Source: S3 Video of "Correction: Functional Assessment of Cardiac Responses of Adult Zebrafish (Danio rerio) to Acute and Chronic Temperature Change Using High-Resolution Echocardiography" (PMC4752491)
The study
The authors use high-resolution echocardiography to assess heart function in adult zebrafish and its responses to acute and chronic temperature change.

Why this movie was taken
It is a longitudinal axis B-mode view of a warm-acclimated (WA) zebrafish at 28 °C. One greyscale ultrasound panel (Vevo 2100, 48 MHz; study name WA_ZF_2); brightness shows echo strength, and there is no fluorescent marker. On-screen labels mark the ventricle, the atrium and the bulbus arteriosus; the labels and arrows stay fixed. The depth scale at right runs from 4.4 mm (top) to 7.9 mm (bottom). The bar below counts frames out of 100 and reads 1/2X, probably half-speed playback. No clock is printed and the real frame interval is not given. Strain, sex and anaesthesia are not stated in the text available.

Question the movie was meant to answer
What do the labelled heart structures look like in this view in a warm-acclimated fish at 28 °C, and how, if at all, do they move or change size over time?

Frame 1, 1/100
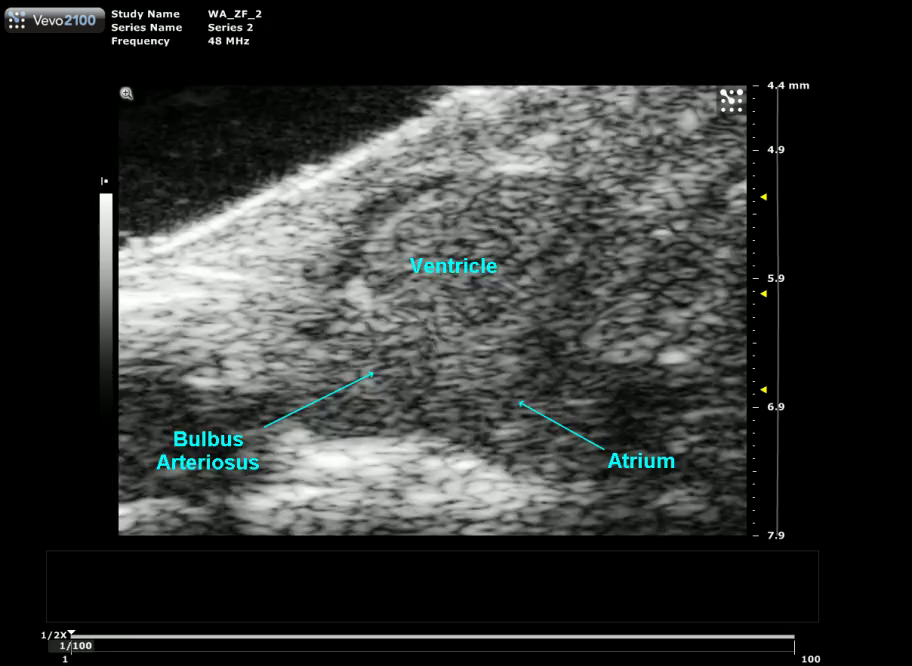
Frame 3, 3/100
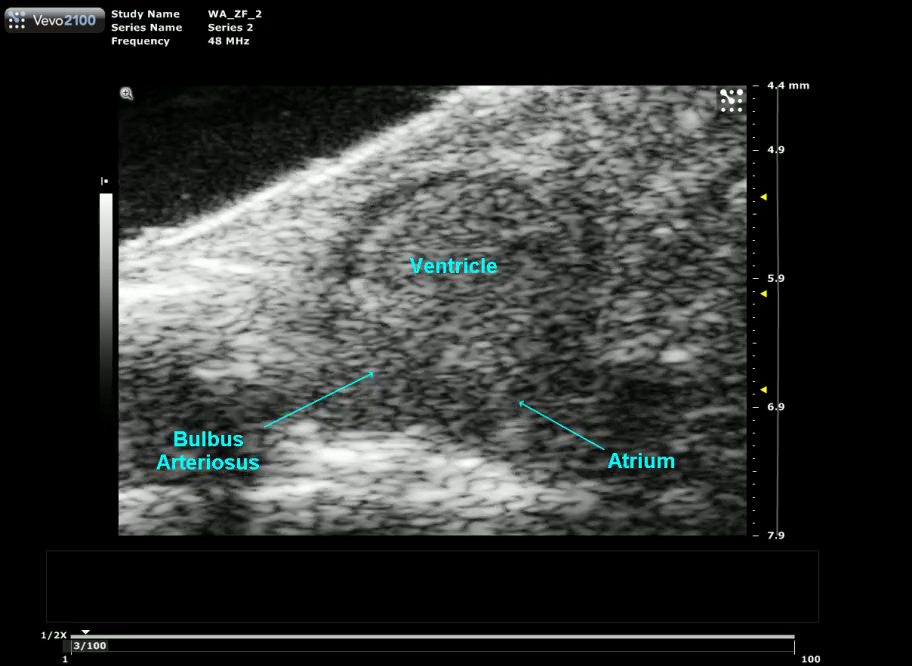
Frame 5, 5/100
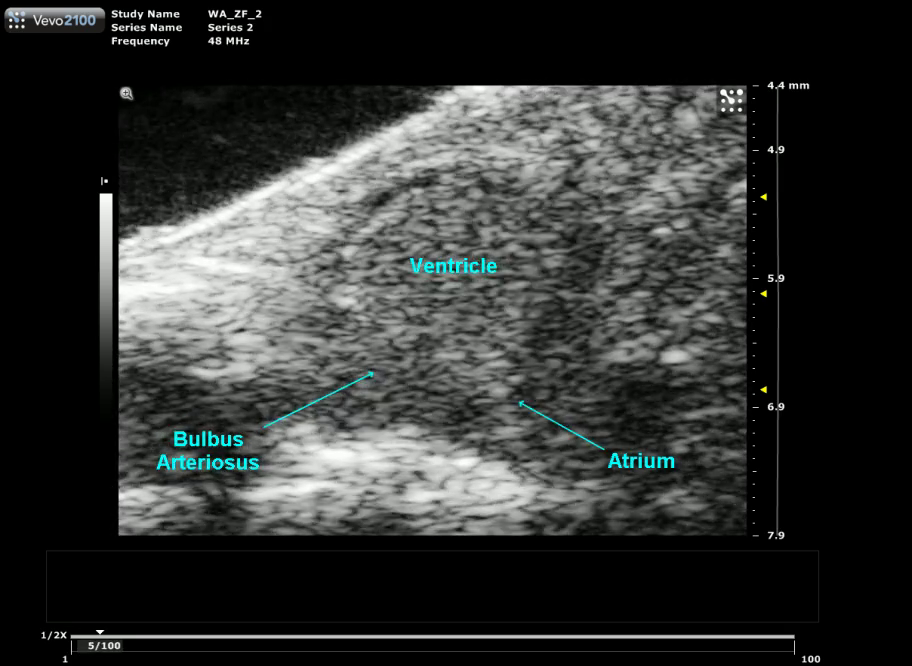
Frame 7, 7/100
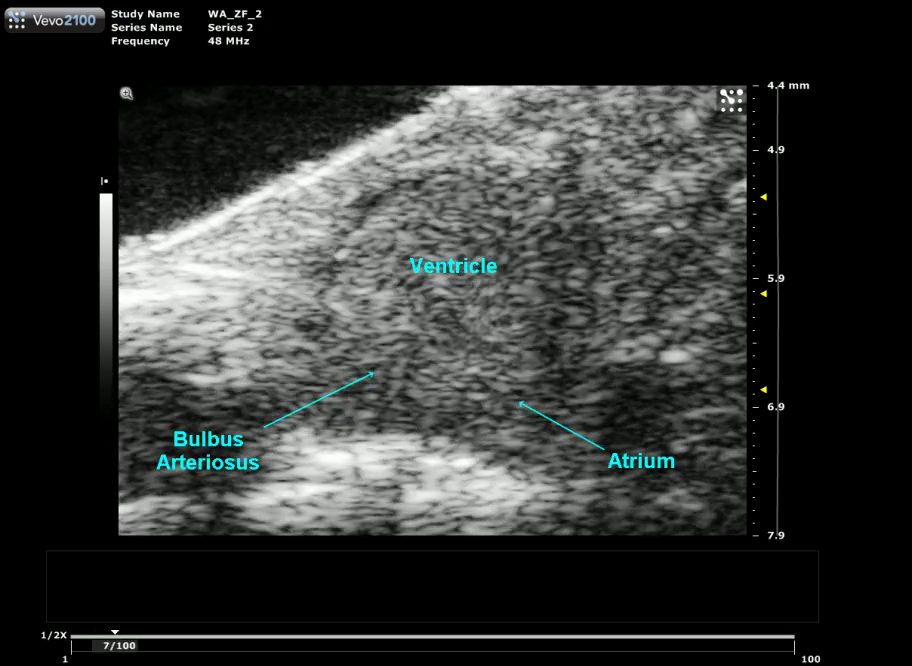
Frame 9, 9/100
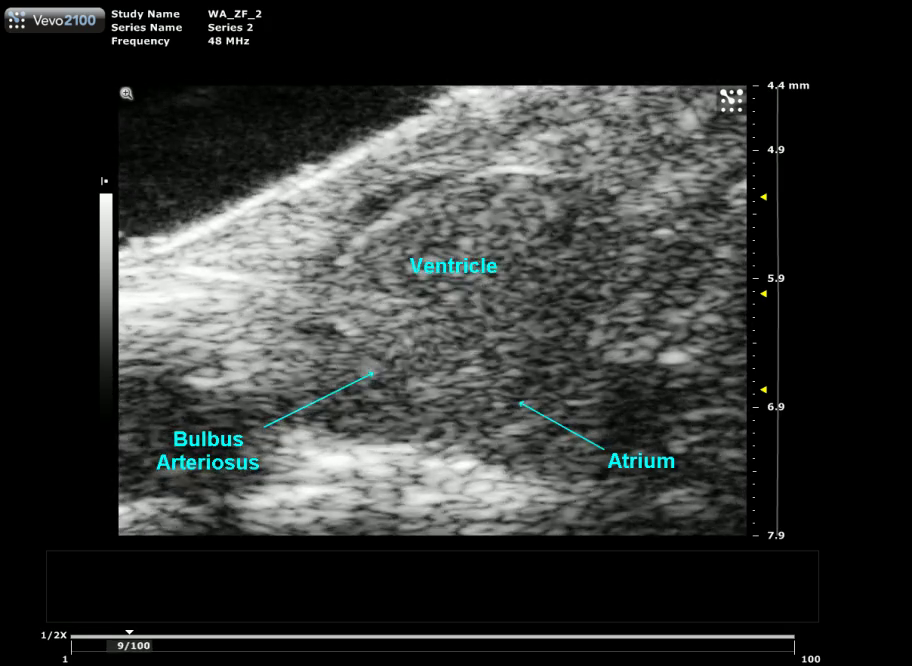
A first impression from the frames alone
A second rhythm of about eight counts runs through the tissue around a heart beating about every 10.4 counts. Seen: the kymograph shows twelve regular swings of the deep tissue, while the ventricle has ten small states about 10.4 counts apart. The deep tissue is nearest the heart in some ventricular small states (12, 53, 84-85) and away in others (32, 73). From the notes, the motion is strongest toward the bulbus and weak behind the heart. Inference: the likeliest driver is gill or opercular ventilation, about 1.3 cycles per heartbeat. The alignments are 5 deep cycles per 4 beats (12 to 53), then 4 per 3 (53 to 84-85). This allows either free drift or loose, shifting coupling. The background does not mention a second rhythm, and it could bias wall tracking or rate estimates. It might also affect venous return.

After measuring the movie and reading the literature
Breathing motion probably rocks the zebrafish heart scan
In this one ultrasound movie of one fish, all twelve swings of the head-side tissue follow a regular rhythm about 1.3 times per heartbeat, most likely gill breathing, although breathing was not recorded and nine beats are too few to say whether the two rhythms are linked.

The source of the second rhythm was not recorded. There is no opercular trace, pause in breathing or frame interval in the file, and no second movie. What follows rests on one fish, twelve swings and about nine beats.

The first reader saw correctly. Using the true counts on the playback marker, the movie has two separate rhythms, at 8.06 and 10.42 counts. The slower marks the ventricular rim and inlet region and is the heartbeat. The faster fills the body wall, head-side tissue and deep bright tissue. In the deep tissue it explains 91% of vertical motion, and the heartbeat explains 1%. Swings are 8.06 +/- 0.29 counts apart, beats 10.44 +/- 0.56.

The rhythm is not particular to the deep tissue. Wall, head-side and deep tissue moved ventrally together in 12 of 12 swings, and each moved more than the tissue behind the heart in 12 of 12. Amplitude is about 50 um sideways at the wall and 35 um vertically in the deep head-side tissue.

Ventilation is the best explanation, by inference. The fish lay belly up, held by the tail, and opercular breathing was monitored. If this fish had the published mean heart rate, the swing would be about 3.5 Hz, inside the broad 1-6 Hz reported for restrained, anaesthetised adult zebrafish. The heart is not the driver. A uniformly shaking probe is unlikely, but fin beating or water motion is not excluded.

Coupling is not supported and not tested usefully. The alignments at 12, 53 and 84-85 are what two free clocks with these periods give, and beats fall at all phases of the swing. But the test would have found a 4:5 lock only 7% of the time and a 3:4 lock 24%. A possible dependence of beat length on breathing phase reached significance in 0 of 6 tests.

Does the rhythm disturb measurement? The head-side ventricular edge carries 3.2 px of it beside 4.4 px of cardiac motion, so it does contaminate a fixed-point trace there, although tracking at that edge is poor. Removing it lowered the spread of beat excursion from 0.25 to 0.15, but 14% of control fits did as well, so that improvement is not established; five-beat averages still varied. Bias in the authors' ejection or heart-rate values, and any effect on venous return, are untested.

The paper's text, now read through to its supplement list, mentions breathing only as a health check. Its figures and supplements could not be opened. The nearest opened work already records both rhythms in anaesthetised zebrafish, and another excludes motion-affected beats. This is an ordinary rhythm, measured but not new.

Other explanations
(1) Pectoral-fin beating, pump or probe vibration, or another external shake: about 7%. The several-fold fall in motion behind the heart in 12 of 12 swings argues against a probe shaking uniformly, but fin beating or water motion rocking the free head end cannot be excluded. (2) Heartbeat recoil or subharmonic: below 1%; the deep tissue carries R2 0.01 at the cardiac period and the ratio 1.29 is not harmonic. (3) Scanner, playback or sampling artefact: about 1%; motion is graded in space and directional while screen labels stay fixed. Aliasing of a much faster motion is not formally excluded but would need over 20 Hz at 28 fps (inference). (4) Separately from source: weak or true phase locking is not excluded. Drift is sufficient: 41 counts is 5.1 swings and 3.9 beats; 31.5 counts is 3.9 swings and 3.0 beats.

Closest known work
Nearest: PMC9587047 (opened by passages). Adult zebrafish, restrained, 2-phenoxyethanol, ECG plus high-speed gill video; ventilation 1-6 Hz, heart 1-4 per s. Same: both rhythms in anaesthetised adult fish. Differs: no ultrasound; no heart displacement by breathing in the passages read.
PMC5278526 (opened by passages): underwater echocardiography of adult zebrafish, sedated without cessation of breathing; beats affected by motion artefact were excluded. Same set-up; no measured breathing motion in the passages read.
PMC4390243 (opened by passages): imaging after opercular movement declined. PMC6527763 (opened by passages): gill movement watched during zebrafish Doppler. PMC7554775 (opened by passages) and PMC9923008 (opened by passages): reviews, no matching measurement found. PMC4701665: source, text read.
Left as new: only the size, direction and spatial spread of this motion in one movie; a descriptive detail, not a new phenomenon.

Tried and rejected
(a) Phase locking: no ratio significant, power 7-24%. (b) Beat length against breathing phase: 0 of 6 tests significant. (c) Claim that breathing explains the beat-to-beat spread in edge excursion: removing the 8-count rhythm lowers the CV from 0.25 to 0.15 over 8 beats and even a single harmonic does so, but 14% of 49 control fits at unrelated periods (median CV 0.23) did as well or better. I therefore withdraw it as a shown effect. (d) Claim that five-beat averaging removes the effect: raw five-beat means still run from 10.4 to 12.5 px, so not shown. (e) Particles in the water as a ventilation flow marker: 2 tracks only, drifting headward and slowing; too few to test. (f) First tracking script failed and was replaced by template matching.

